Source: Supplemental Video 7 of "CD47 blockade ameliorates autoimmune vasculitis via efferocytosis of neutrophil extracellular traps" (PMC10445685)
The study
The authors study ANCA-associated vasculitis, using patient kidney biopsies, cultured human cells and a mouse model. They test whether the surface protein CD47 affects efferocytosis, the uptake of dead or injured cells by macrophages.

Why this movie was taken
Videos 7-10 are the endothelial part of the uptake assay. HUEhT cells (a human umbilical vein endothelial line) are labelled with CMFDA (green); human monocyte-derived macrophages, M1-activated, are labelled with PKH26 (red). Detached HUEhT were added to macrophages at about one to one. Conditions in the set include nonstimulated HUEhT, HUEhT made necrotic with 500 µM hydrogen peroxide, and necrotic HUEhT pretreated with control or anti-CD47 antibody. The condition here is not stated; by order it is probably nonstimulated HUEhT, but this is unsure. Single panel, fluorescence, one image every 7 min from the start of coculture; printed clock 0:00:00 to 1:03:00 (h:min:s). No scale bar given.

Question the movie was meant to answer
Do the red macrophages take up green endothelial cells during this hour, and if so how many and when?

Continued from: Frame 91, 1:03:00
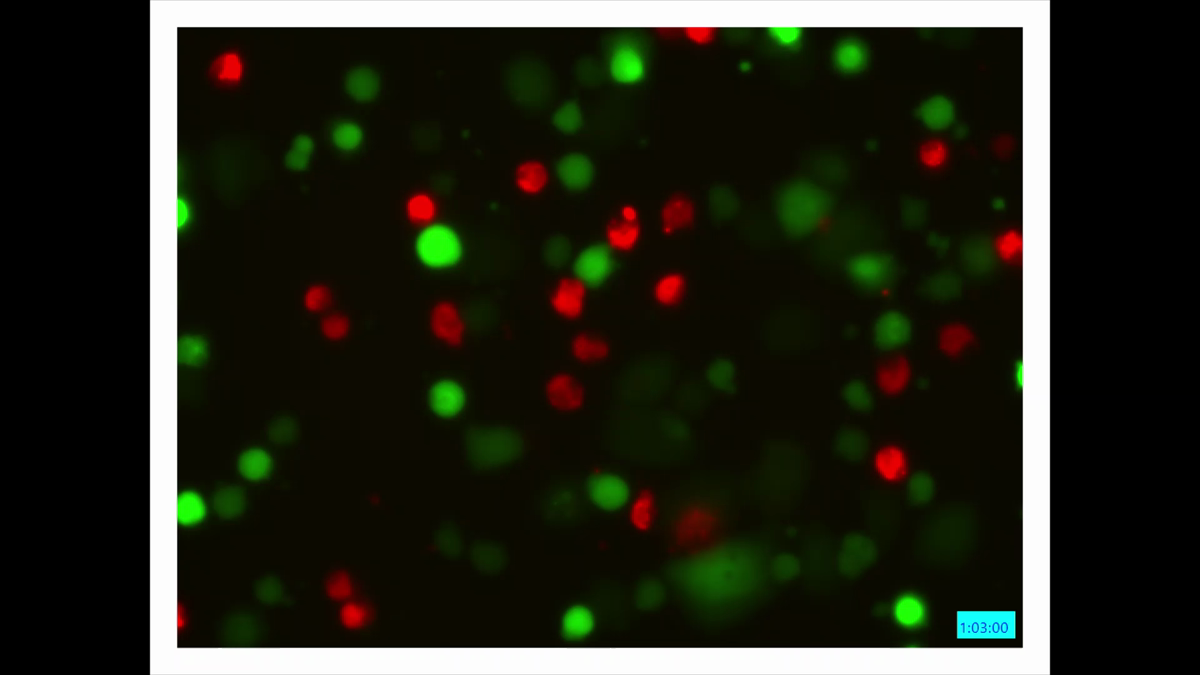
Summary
Macrophages clear dying cells by recognising eat-me signals, anchoring the target and closing an actin-driven cup around it. In other systems, CD47 on the target restrains this through SIRPα. Here the macrophages met endothelial cells without visibly reaching the cup stage, while many endothelial cells settled and probably spread on the dish. From 0:00 to 1:03:00, most PKH26-labelled macrophages held position. CMFDA-labelled HUEhT cells at first mostly moved, probably carried by fluid; about a third held still early on and about 60% at the end. One very bright HUEhT cell stayed against the same macrophage for the whole hour. A second macrophage reached it in two steps by 0:14:00, had pulled slightly away by 0:28:00, elongated by 0:35:00, then retreated to about one macrophage width by 1:03:00. Several HUEhT cells bulged around 0:14:00 and later looked smooth, probably through reversible blebbing or tumbling. Others became broad and dim almost in place, with their total CMFDA largely conserved while they widened.

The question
I saw no macrophage take up an endothelial cell: zero events among about 20 macrophages, so there is no uptake time to give. Close contacts at 0:14:00, 0:35:00 and 0:49:00 show the signals side by side, and 1:03:00 still shows no CMFDA body inside a PKH26 outline. Overlap alone would not have been enough: in companion Video 8 a macrophage carries overlapping CMFDA at 0:21:00, but by 0:42:00 the endothelial cell lies beside it. The movie answers clearly for whole-cell uptake in this field, but only partly for efferocytosis overall, because small or dim fragments could be hidden by strong PKH26 signal or lie out of focus. The condition is unconfirmed, so the result cannot be assigned to CD47.

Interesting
Broad, dim HUEhT patches grew from about 2% to 14% of the field here, against about 4-6% at the end in Videos 8-10. Two cells widened by more than half in 14 minutes with total CMFDA nearly unchanged; their later fading resembles that of a round, stationary cell. Spreading of viable cells explains this better than dye leakage, and would suit a nonstimulated condition. In fibroblasts blebbing precedes spreading (PMC2581916), which could also explain the lobed cells. I am fairly sure of the pattern, less of the cause, since swelling or focus could contribute. Z-stacks with propidium iodide would separate them.

One HUEhT cell and its macrophage stayed in contact for 63 minutes without a cup. Binding may be uncoupled from engulfment, or they may simply have settled together. The contact is clear; adhesion is a guess. Gentle flow would test tethering, and annexin V, F-actin imaging and CD47 or SIRPα blockade would test the missing step.

A round PKH26 body sits on a central macrophage from 0:00:00 to 1:03:00. It could be a long-lived bleb, a macrophage fragment or a small neighbour. Its persistence is clear, its identity uncertain. Faster confocal imaging with membrane and nuclear dyes would show whether it is connected.

